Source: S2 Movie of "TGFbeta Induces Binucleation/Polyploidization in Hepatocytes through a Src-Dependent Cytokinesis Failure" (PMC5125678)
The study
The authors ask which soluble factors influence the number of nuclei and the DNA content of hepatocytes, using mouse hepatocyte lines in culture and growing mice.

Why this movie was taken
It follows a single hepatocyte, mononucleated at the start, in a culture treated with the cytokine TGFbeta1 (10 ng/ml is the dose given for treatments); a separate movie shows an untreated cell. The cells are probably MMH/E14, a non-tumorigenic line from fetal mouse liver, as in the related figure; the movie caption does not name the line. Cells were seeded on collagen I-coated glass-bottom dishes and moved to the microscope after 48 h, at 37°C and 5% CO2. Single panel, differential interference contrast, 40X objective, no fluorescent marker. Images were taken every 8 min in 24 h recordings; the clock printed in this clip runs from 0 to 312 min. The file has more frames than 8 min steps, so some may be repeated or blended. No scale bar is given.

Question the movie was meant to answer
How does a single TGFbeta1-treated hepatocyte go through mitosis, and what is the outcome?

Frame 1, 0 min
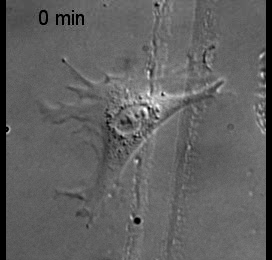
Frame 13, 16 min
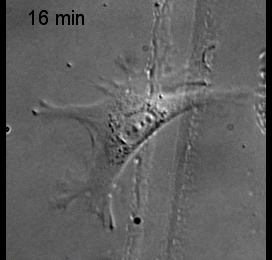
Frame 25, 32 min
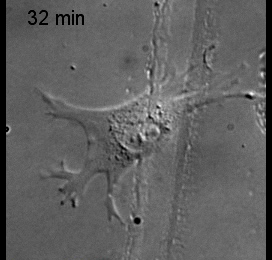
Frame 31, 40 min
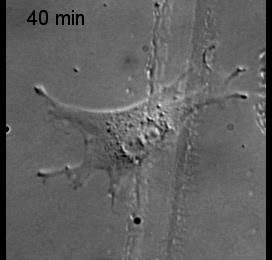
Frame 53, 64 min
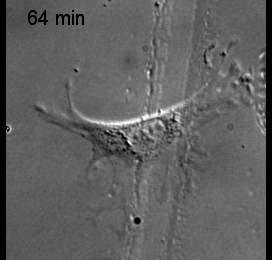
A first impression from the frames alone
A bead left by the cell keeps moving toward it with no visible link, stops when the cell rounds, and is recaptured by the respreading lamella after mitosis. Seen: a bead sits at a filament tip at 0 min and looks isolated by 16 min. It then creeps toward the cell body through interphase, roughly two thirds of the initial nuclear length in total by 104 min, including a step during rounding (88 to 104 min). Fixed substrate marks do not move. It is almost stationary from 104 to 160 min, while the cell is round or only starting to spread, and moves inward again once a lamella reaches it (168 to 184 min). At 96 min a very faint strand appears to point toward it. Later notes treated it as an outside particle, but followed from the start it looks like the same object. Known: retraction fibres can be too thin for DIC, and membrane beads (migrasomes) can form on them. Inference: an unseen fibre tethered the bead until rounding cut or slackened it, and the post-mitotic cell then picked up its own remnant or a particle it had held before. This would mean that material left outside is retained through mitosis.

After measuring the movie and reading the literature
Bead drawn toward a cell, re-collected after mitosis
In one liver cell, a speck at the tip of a retracting filament was drawn straight toward the cell for over an hour, possibly by a thread too thin to see clearly, stopped once the cell had rounded up to divide, and was carried inward when the cell spread out again.

What cannot be settled comes first: this is one bead, one cell and one unlabelled movie at 8 min steps. Whether a fibre pulls the bead, when that fibre is lost, and where the bead came from are inferences.

A liver cell treated with TGFbeta1 retracts a filament ending in a small bead. At 0 min filament joins bead and cell; at 8 min it is thinner; by 16 min the bead seems alone. Yet over 104 min it moves 28.8 px toward the cell along an almost straight line, 0.36 px off axis. Substrate marks shift less than 0.7 px, and the one other speck I could follow, not visibly touched by the cell, stays within about 1 px. The motion is real.

A thin link is likely but weakly seen. In stacked images the darkest direction from the bead is 33 deg at 16-48 min and 32 deg at 72-104 min, near the path, and not at 112-152 min. At 96 min a strand from the cell points to the bead without visibly reaching it. Against this, only 3 of 12 single frames pass a random-line test and 1 of 12 a step test, and a check at a fixed position found part of the dip still there later. I put a tether at about 70%. Rounding brings 9.2 px in two steps, scarcely larger than the first step of the movie, and the bead then stops, with a slight backward shift. It also paused and reversed at 40-56 min while the edge receded, so its speed does not simply follow the edge.

After failed division the lamella touches the bead at 160-168 min; it moves 18.6 px inward between 176 and 184 min and on toward the two nuclei. In the untreated movie the one free bead I followed was also displaced when a neighbour's lamella edge reached it. So inward carriage by a lamella need not depend on TGFbeta or mitosis.

The first reader's observation holds, with those corrections. Of its interpretation, a tether is favoured; a cut tether, a cell-made remnant, a migrasome or uptake are untested.

The source paper does not report this; Fig 3A shows an unmarked speck consistent with the bead. The nearest paper I opened shows particles carried inward along filopodia and retraction fibres (PMC2518865); mitotic fibres and their severing are known too (PMC7614879). A 1997 paper on nodules moving rearward during mitotic rounding could not be opened. What is left as new is one bead followed through mitosis to re-collection. A membrane and tetraspanin-4 label at 30 s intervals would test the fibre and the bead's origin.

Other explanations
1. Particle carried along the outside of a standing fibre by actin retrograde flow: about 18%. Reported flow is 1-5 um/min (PMC2518865); this bead probably moves about 0.1 um/min (scale assumed, no scale bar). Slow, but not excluded for a particle that also sticks to the glass.
2. Free particle drifting in flow: about 4%. It would not be expected to run straight, stop after rounding and leave the control speck fixed; only one control speck was available.
3. Early and late specks are different objects: about 3%. Track continuous to 176 min; the 18.6 px jump at 176-184 min is the weak link and was re-seeded by hand.
4. Stage or substrate motion: under 1%.
5. Pull by something else unseen, such as a matrix strand: about 4%.
6. The bead is a migrasome: about 25%, a question of identity that can hold together with the best explanation; not testable here.
7. Special retention through mitosis: not needed; the S1 bead followed was moved by a lamella edge without it.

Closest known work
Nearest opened: PMC2518865: virus particles on filopodia and retraction fibres are carried to the cell body by retrograde flow, a process the paper also cites for beads. Same: directed transport of a particle toward the cell along thin protrusions. Different: much faster, no mitosis.
PMC7614879 (opened): mitotic cells stay attached by thin retraction fibres, which can be severed by contractility and guide respreading. Same setting; no bead in the passages read.
PMC3791455 (opened): filopodium holds a surface-bound particle, lamellipodium lifts it. Same second step; in that paper filopodia alone did not pull the bacteria in; macrophages, no mitosis.
PMC9950420 (opened): small puncta can move along retraction fibres.
PMC11473597 (opened): detached migrasomes are taken up by neighbours or stay outside; passages read give no re-collection by the parent.
PMC11081009 (opened): filopodia can carry tip swellings like migrasomes.
PMC276063, Cramer & Mitchison 1997, on "retraction of the cell margin and rearward flow of nodules during mitotic cell rounding": NOT opened, title only from a reference list; probably the closest of all.
Left as new: following one bead from before rounding to re-collection after a failed division, n = 1.

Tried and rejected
First tracker (darkest point) lost the bead at 184 min; replaced by template matching with hand re-seeding at 0, 8 and 176-200 min. After 256 min the track wanders between granules and is not used, though by eye a bead stays in view to 288 min or later. Line tests on single frames mostly failed: 9 of 12, and 11 of 12 for the step filter. The stacked scan's z values come from correlated angles and an orientation noticed beforehand, so they are not p values; 56 and 64 min were omitted from the stacks. Fixed-position control: dip at 32 min partly persists at 112-152 min, inconclusive and partly against the fibre. Reading the rounding step as a special pull was dropped, since the first step of the movie is nearly as large. The S1 automatic list mixes granules with beads; only the bead at (53,200) was followed individually. The fibre scan on the control speck was not run.

